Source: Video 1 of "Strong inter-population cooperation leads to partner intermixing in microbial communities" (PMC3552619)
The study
The authors use simulations and experiments, including engineered budding yeast (Saccharomyces cerevisiae) strains, to ask how ecological interactions between two populations affect their spatial arrangement in communities grown on a surface.

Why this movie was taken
To obtain realistic rules for how cells rearrange when they divide, for use in the three-dimensional models. A single yeast strain expressing YFP was placed as scattered cells on top of solid agarose and filmed from above; the exact strain is not stated for this movie. There is one panel, in greyscale, showing YFP fluorescence. Methods describe an inverted camera-based fluorescence microscope, 10x objective and 30 °C chamber for time-lapse; signal from cells at different heights adds up in the image. All images have the same exposure time. The printed clock runs from 0.5 to 18.0 hours, with 36 frames in the file (about 26 distinct). The caption gives the scale bar as 20 µm, but this looks too small for the size of yeast cells in the frames, so absolute scale is uncertain.

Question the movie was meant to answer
Where do new cells go as yeast divide on a surface, and how does fluorescence change across each group over time?

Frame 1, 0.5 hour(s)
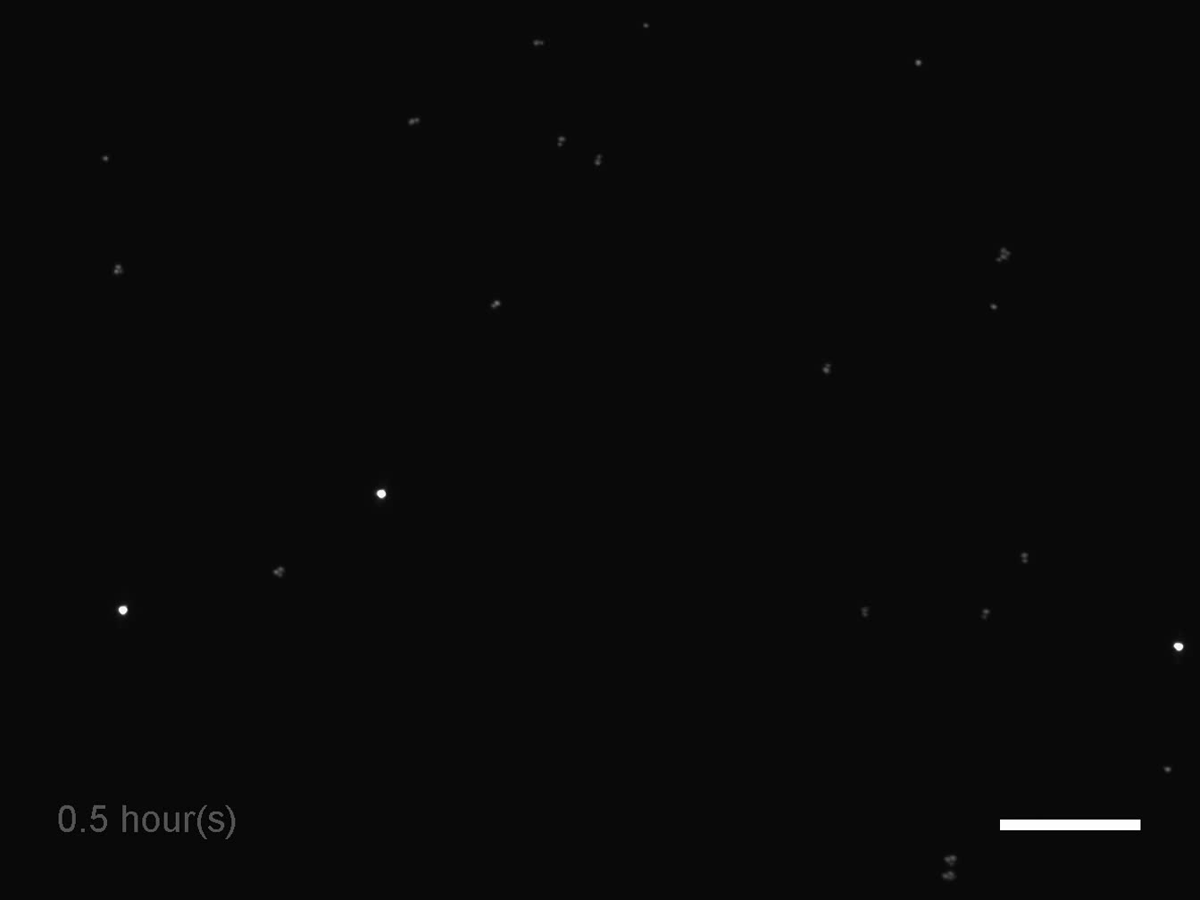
Each founder here is a budding yeast cell that makes its own YFP and cannot move, so its descendants can only go where division and pushing put them. In budding yeast generally, a daughter grows from a site on the mother's surface, inherits cytoplasm and YFP with it, and stays beside her after the walls separate. On agarose, nutrients diffuse up from below. A new cell can slide outward along the surface or, where neighbours, friction and adhesion resist, be squeezed up onto other cells. The experiment asks which happens and when. Because signal from stacked cells adds up, spreading should widen a group, while piling up should brighten its middle, although more YFP per cell would brighten it too.

At half an hour the community is a sparse set of about nineteen founder groups. Most are isolated, but a few have close neighbours, the nearest only about two cell widths away. They are faint singles, touching pairs that are probably mothers with buds or recent daughters, or clusters of a few cells, all apparently one layer deep. Their YFP varies about twofold between groups, so they give only a rough single-layer baseline. Three compact spots are far brighter; they may be dead, autofluorescent cells or unusually strong expressers, and whether they divide will help to tell. No growth can be judged yet.

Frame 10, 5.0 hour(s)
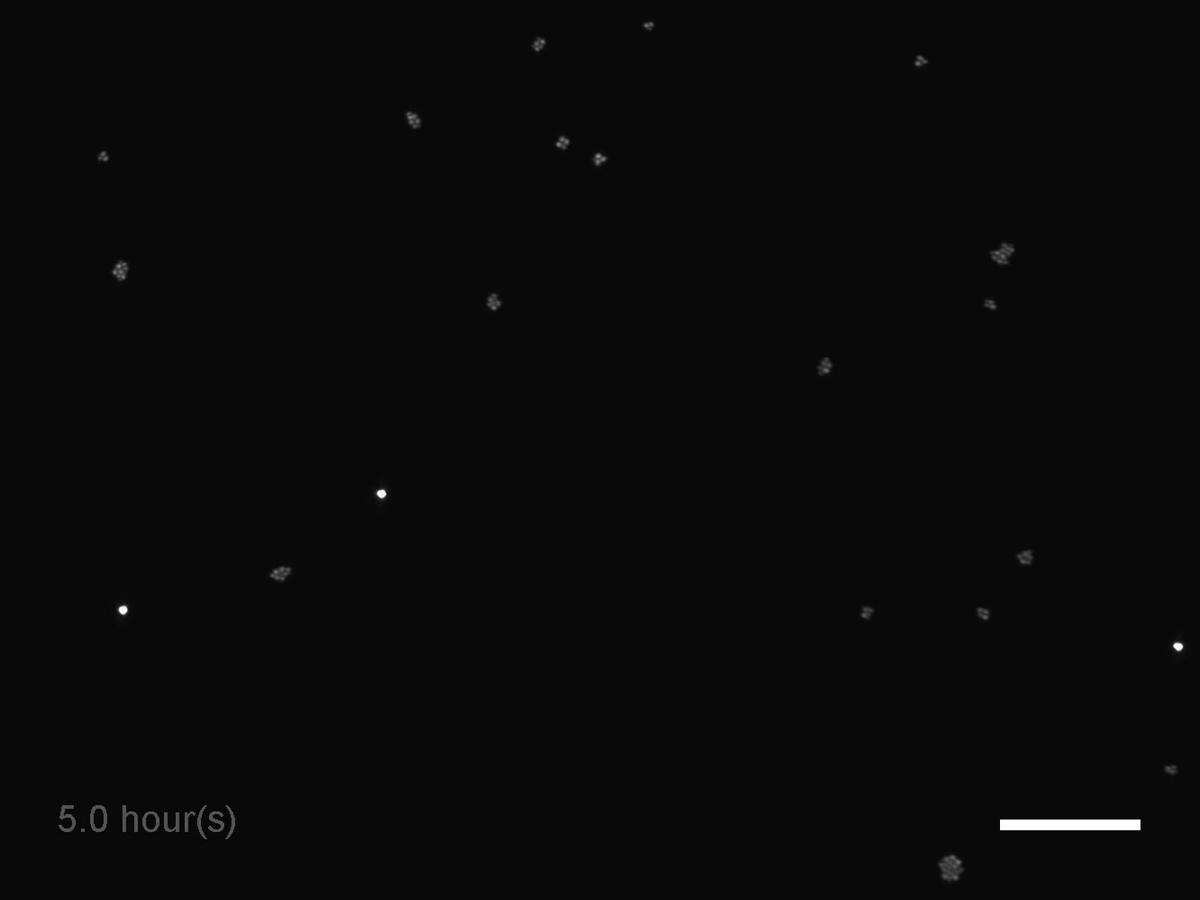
The founders are dividing, and nearly all their daughters are staying on the agarose beside their mothers. Pairs have become patches of roughly four to eight cells and singles groups of three or four, most still resolvable as separate, closely packed YFP spots. Each patch widens without a persistently brighter middle, so new cells are probably pushing neighbours sideways: in so small a group every cell is near a free edge, and sliding costs less than lifting. YFP per unit of covered surface rises by about an eighth in the first hour and then holds steady, so synthesis afterward roughly keeps pace with dilution by growth.

The footprint gains only about a third by 2.5 hours and then nearly doubles by 5, consistent with a lag as cells adjust to the agarose, though counts this small are also sensitive to where each founder was in its cycle.

The two closest clusters touch by about 2.5 hours and have packed into one rounded patch, an early sign that pushed cells fill the hollows in an outline. The three very bright spots have not divided, favouring dead cells or non-cell particles over strong expressers.

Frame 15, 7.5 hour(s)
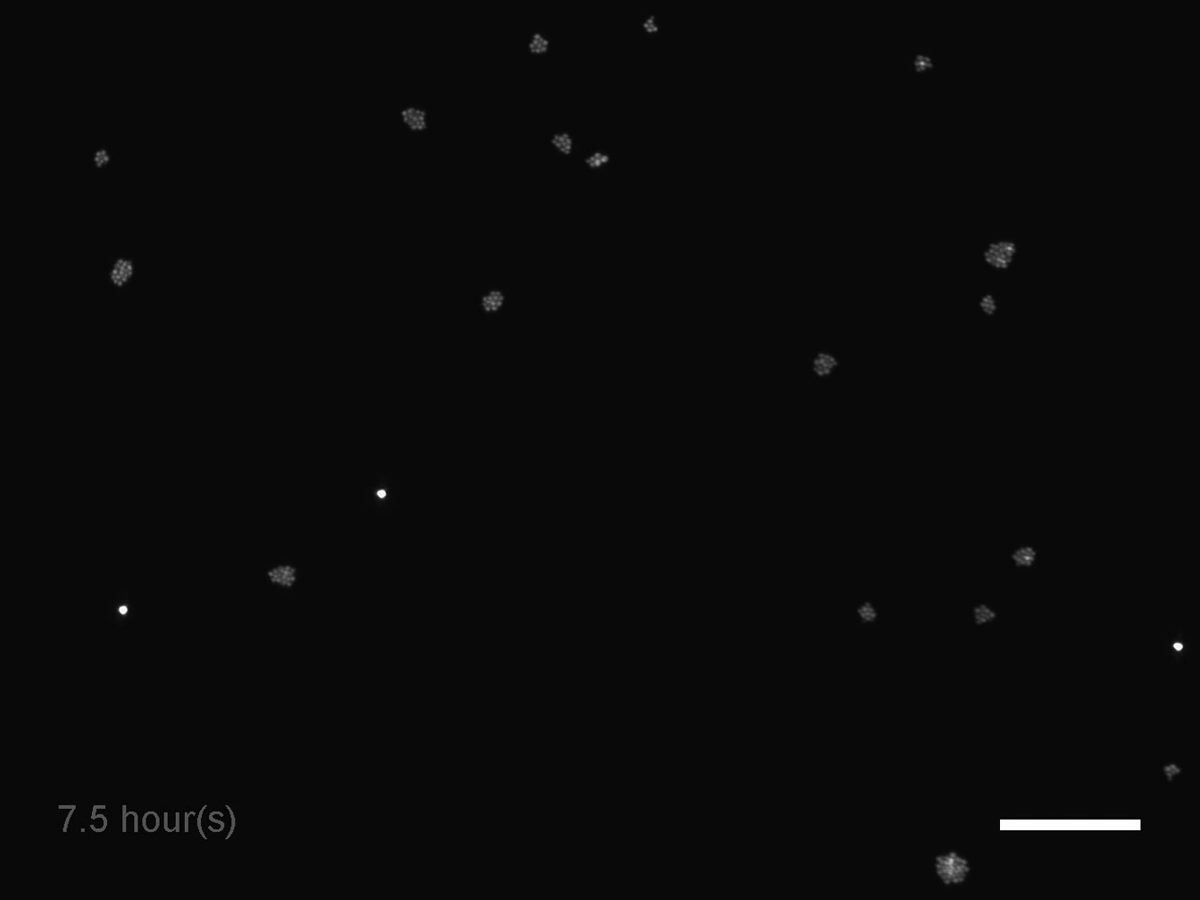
Most daughters are still joining the bottom layer, but some cells have probably begun to sit on top of others. Patches have roughly doubled in footprint in 2.5 hours and stay compact, so most divisions are still pushing neighbours outward across the agarose. What is new is cell-sized bright points. The first is brief: at 5.5 hours a patch of about eight cells shows one spot over twice its neighbours' brightness, and by 6 hours all its cells lie side by side again. A lasting bright middle appears first in the largest patch, from 6 hours, and several others show points by 7 to 7.5 hours.

A cell squeezed up and then dropped back fits the brief spot, but simple overlap only moves light around, whereas that patch's total YFP signal jumped by about 30% in the half hour, against the usual 13%, then held. A raised cell may send more light to the lens, or one cell may have brightened.

An interior cell must shift a ring of neighbours to make room, so in larger patches lifting probably becomes easier than sliding. Size is not the whole rule, since such small patches also show points, and bud direction may matter. Some points lie near an edge, where a strongly expressing cell remains possible.

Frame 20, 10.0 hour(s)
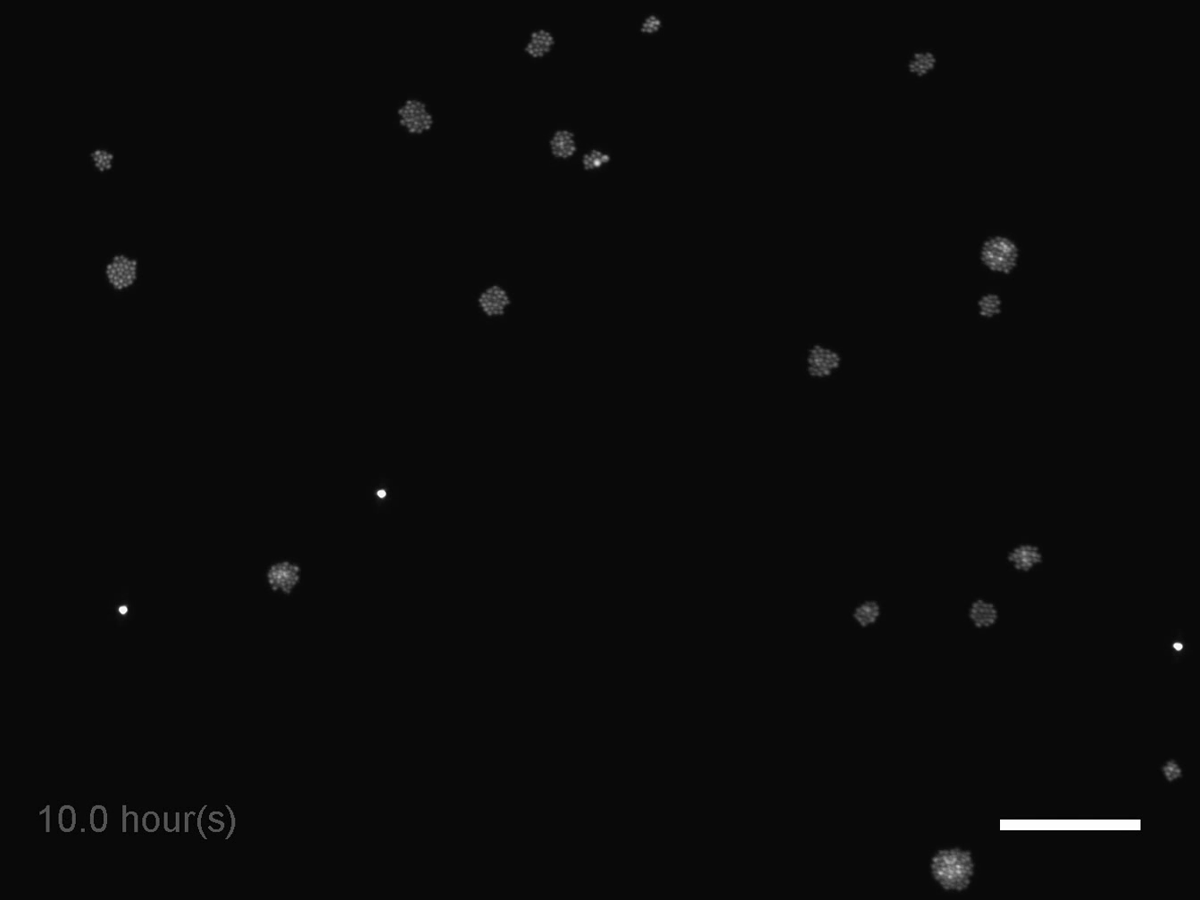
Growth is now going two ways: cells at the rims keep extending the patches across the agarose, while in some patches more interior daughters are probably being lodged on top. The two largest patches and one mid-sized patch gain many bright points across their middles, about one and a half times the rim's level, but keep a dimmer rim of separate cells, which fits overlapping YFP inside and a single layer at the edge. Other mid-sized patches widen with little central brightening, so sliding still absorbs most of their divisions. The larger patches also become rounder, as expected if growth pushes out in all directions, while several small ones lengthen, where each new cell still shapes the outline.

Lifting is not always lasting. The small patch with a bright centre at 7.5 hours has lost it by 8, and the smallest patch flares at one point at 9 to 9.5 hours and dims again by 10. Cells that dropped back into the layer would fit, though a passing change in one cell's YFP is possible.

In one small patch two very bright cells persist toward one end while it grows about as fast as its neighbours; they are perhaps strong expressers or dying cells. A patch-wide rise in YFP would not spare the rims, though higher expression in interior cells remains possible.

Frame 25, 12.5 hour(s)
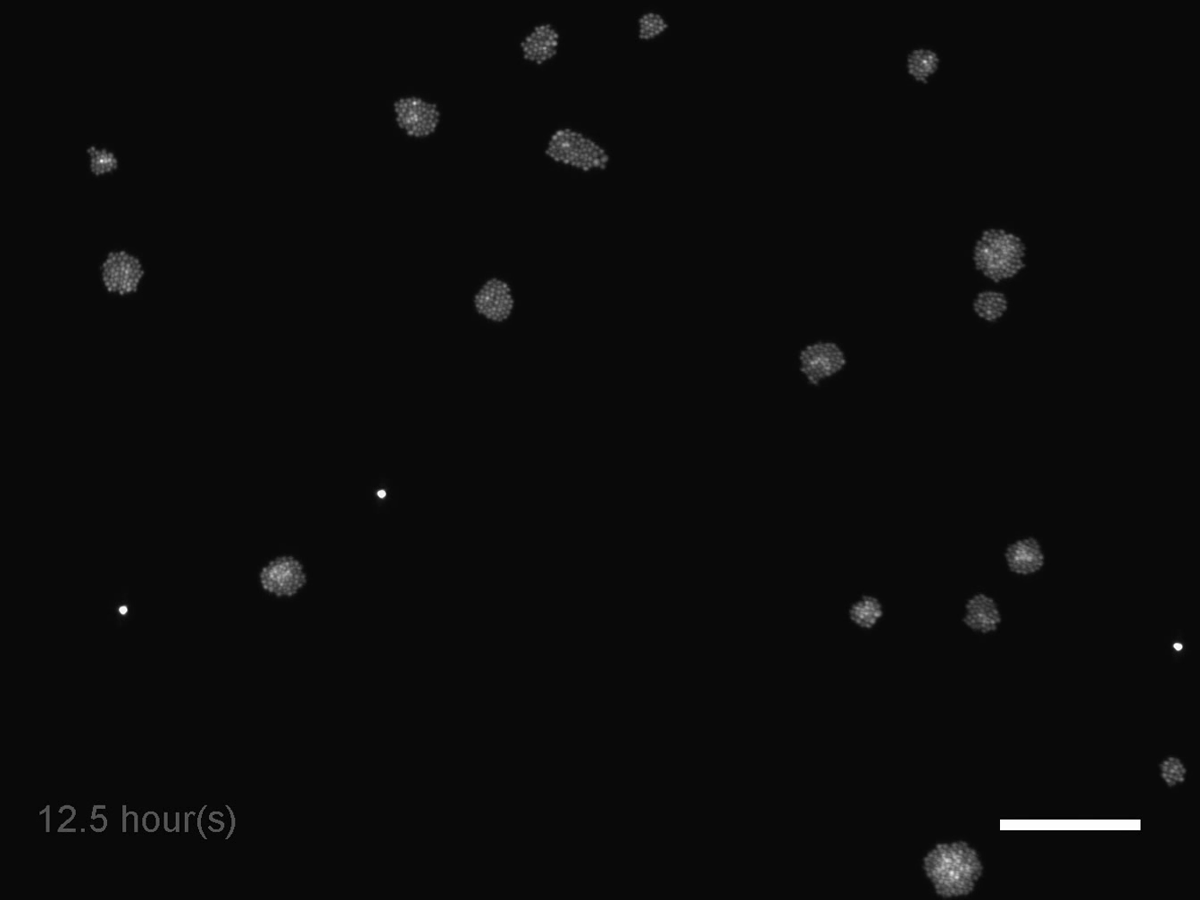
The yeast are still mostly adding to the bottom layer: in 2.5 hours the patches' combined footprint grows about 1.8-fold while their total YFP doubles. The two largest patches have widened by a little over a third, so their footprint has nearly doubled. Their bright interiors broaden behind a dimmer rim, as expected if rim cells keep opening new agarose while a second layer probably spreads inside.

Stacking does not follow size alone. One small patch brightens through its middle, while two larger ones stay fairly even, so bud direction, packing and local adhesion may decide who is lifted. Bright points also come and go: one mid-sized patch shows several near 10.5 to 11 hours, loses them, then brightens more broadly. Probably some raised cells settle back when neighbours make room.

Two neighbouring patches met at about 11 to 11.5 hours and became one elongated patch without a bright seam, so contact has not forced obvious piling up. The two very bright cells in one of them have faded since 10 hours but are still there, as broad, blurred cells at the far end. Staying in place as distinct cells argues against temporary stacking; large cells that are ageing, dying or losing YFP fit better.

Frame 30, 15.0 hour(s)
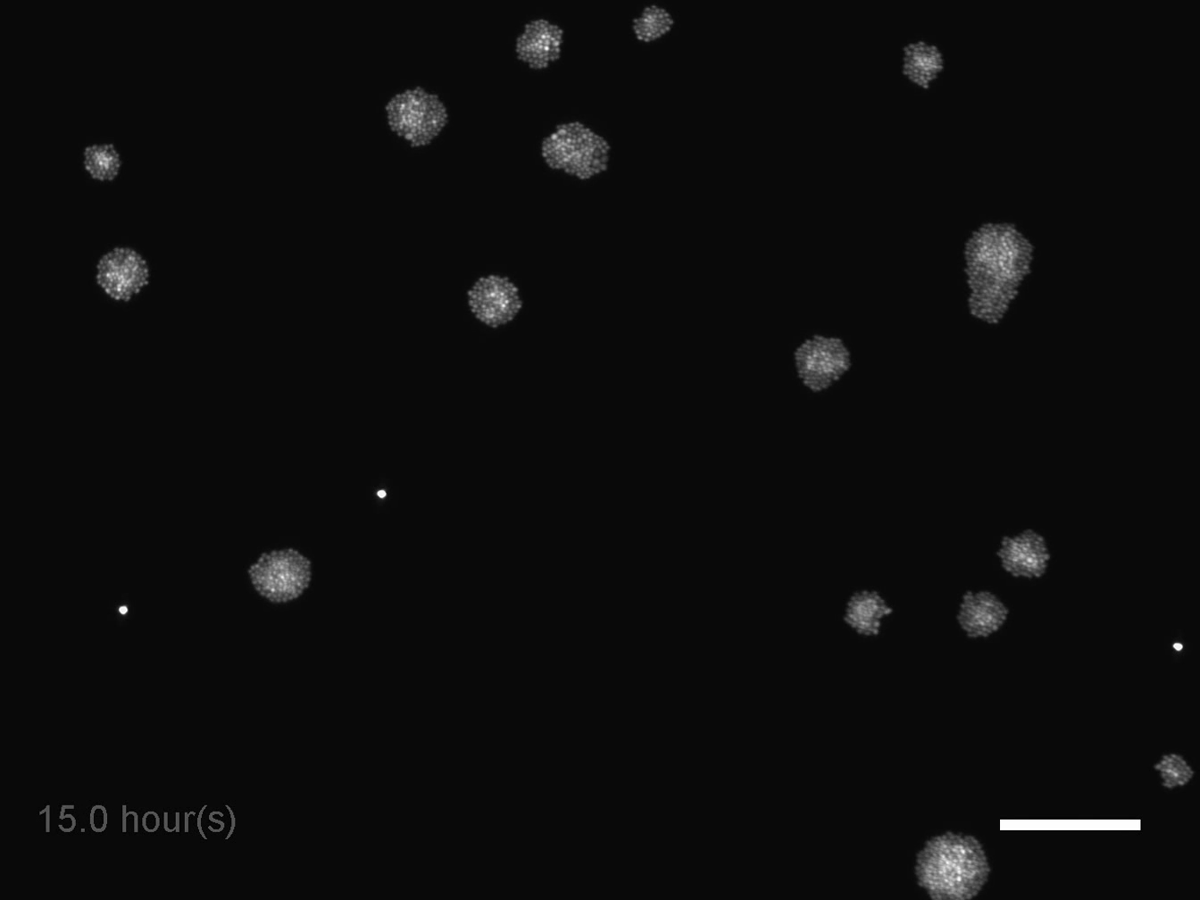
Stacking has probably become general, though the yeast still claim agarose at every rim. Mid-sized patches that were fairly even at 12.5 hours now have interiors one and a half to two times as bright as their dimmer single-cell edges, as expected if YFP from a second layer adds to the first. Each patch wholly in view roughly doubles its total YFP, while footprints gain only about half again to nine tenths, with no clear order by size. Rim YFP is unchanged, so the shortfall in spreading is better explained by daughters going upward than by slower division.

A large patch meets its small neighbour by 13 hours; cells bridge the gap and fill the neck within two hours. The smaller part stays dimmer, with no lasting bright seam, so cells there still find room sideways. The patch formed by the earlier merger rounds up, widening more than it lengthens.

One small, bright-centred patch grows two very bright rim cells by 14 hours, then spreads into a ragged group with a single cell jutting out, perhaps as raised cells slip down to its edge.

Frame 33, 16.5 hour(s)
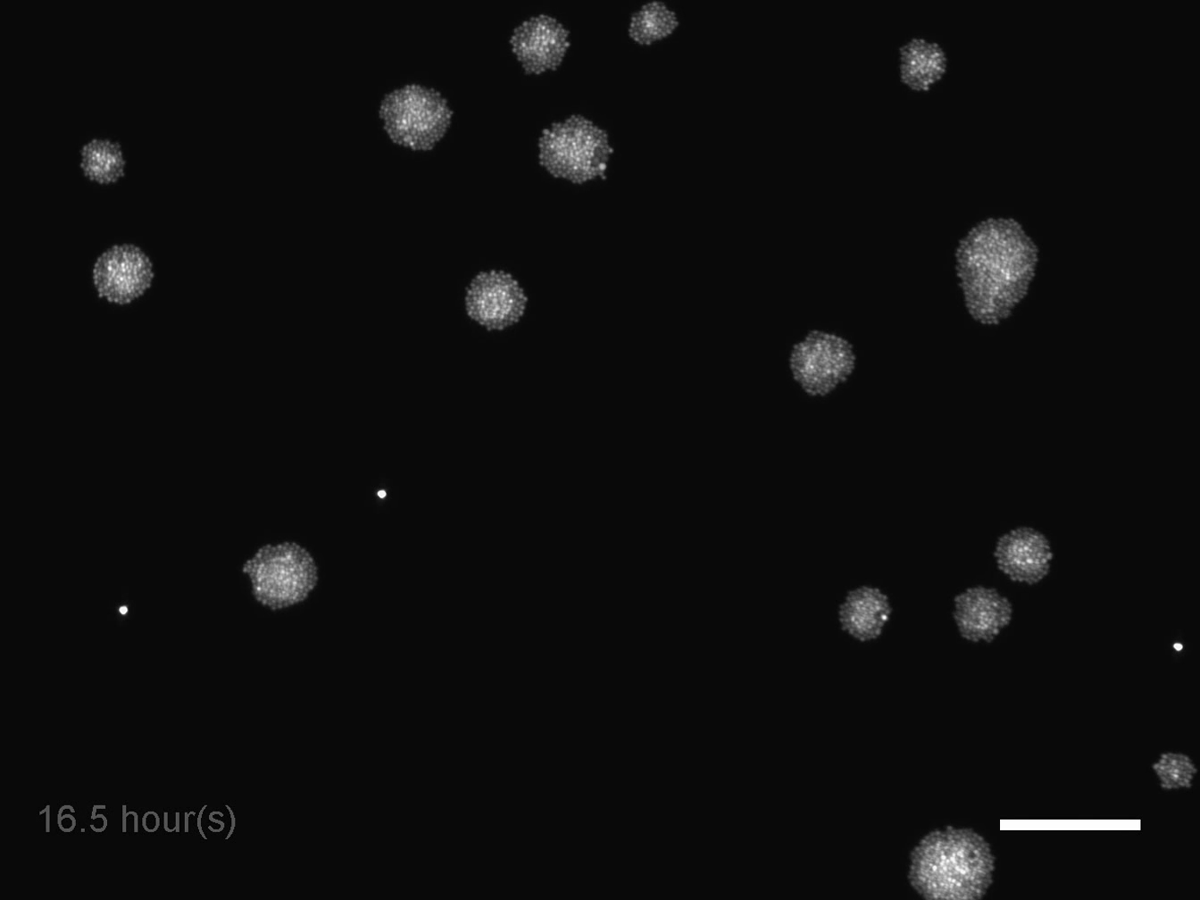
The yeast are smoothing their patch outlines while continuing to spread and probably to stack. Daughters beside a notch have open agarose on several sides, so sideways pushing tends to fill it. The neck of the recently merged patch widens into one blunt outline, and its YFP-bright interior reaches further into the smaller lobe, so a second layer is probably spreading there too.

A notched small patch closes around a protruding cell by 16 hours, leaving an intense point that strengthens by 16.5 hours. Converging neighbours may have squeezed that cell upward. A similar point sits at the rim of the first-merged patch from 15.5 hours, beside a YFP-poor pocket where its broad, fading cells lay. That neighbourhood suggests a failing cell rather than stacking.

The two largest patches gain only about a quarter to under a third in footprint, while the others wholly in view gain a third to nearly a half. Total YFP still rises by about half in the largest wholly visible patch, as elsewhere, so it is probably sending more of its daughters upward rather than dividing more slowly.

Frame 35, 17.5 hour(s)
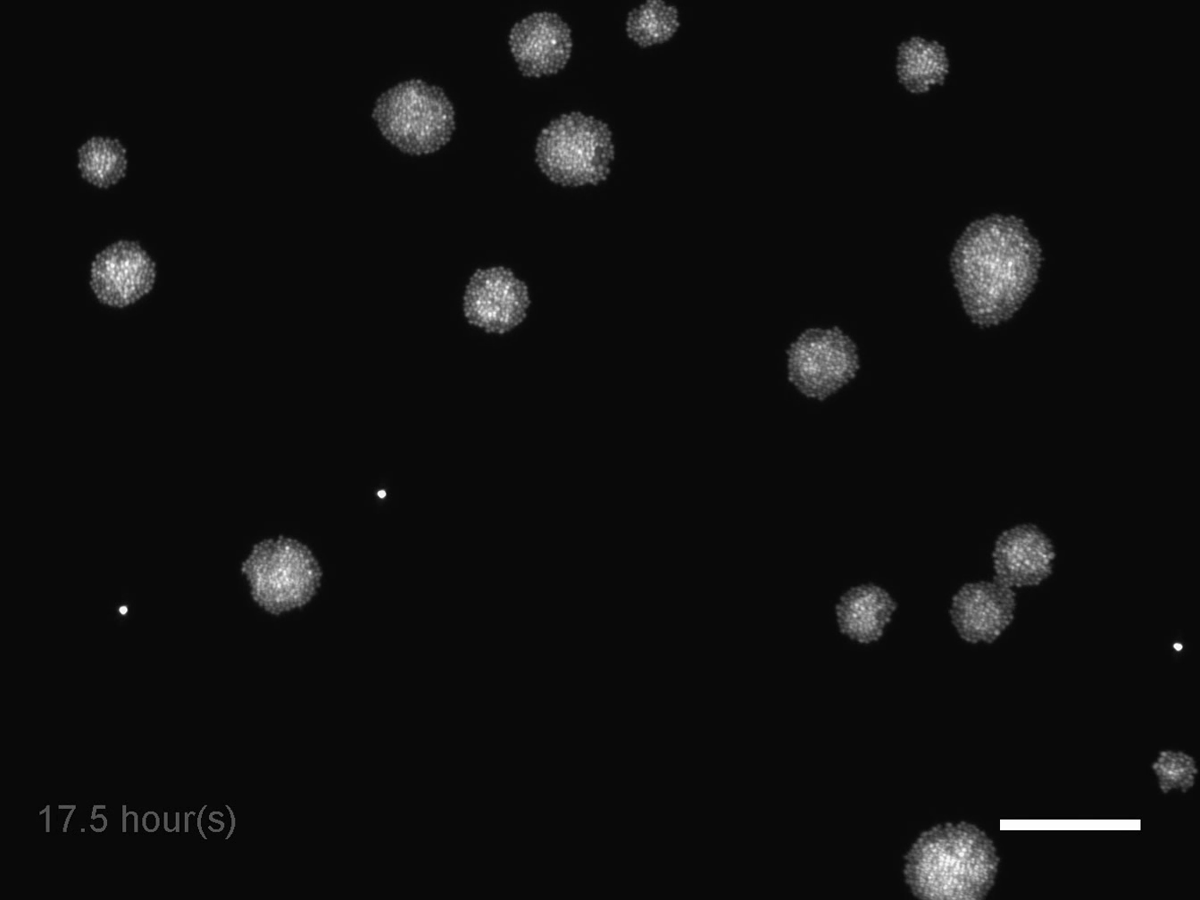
The yeast are still spreading at every rim, and another two neighbouring patches have now joined. The gap between them is open at 17 hours and crossed at 17.5 hours by a band about four cells wide. Their single-layer YFP level suggests that cells meeting there still slide into open agarose rather than climb. The cells facing the gap more than double in covered area in that half hour, while the pair as a whole gains about a seventh, so division on the spot cannot supply the bridge. Cells probably slid in from the two rims, pushed from behind or perhaps drawn together by the liquid film once they touched. The patch merged around 13 hours keeps filling its flank and is now egg-shaped, with YFP-bright cells through most of its interior, consistent with a spreading upper layer.

Both intense points near patch rims are gone by 17 hours. That is too fast for dilution by growth, since footprints gain only about a quarter per hour. Each leaves a YFP-poor pocket that rim cells are enclosing. A raised cell dropping back would leave a normally bright cell in the layer, so a dying cell that leaked its YFP or was lost fits better, though no marker here reports death.

The largest wholly visible patch widens proportionally least.

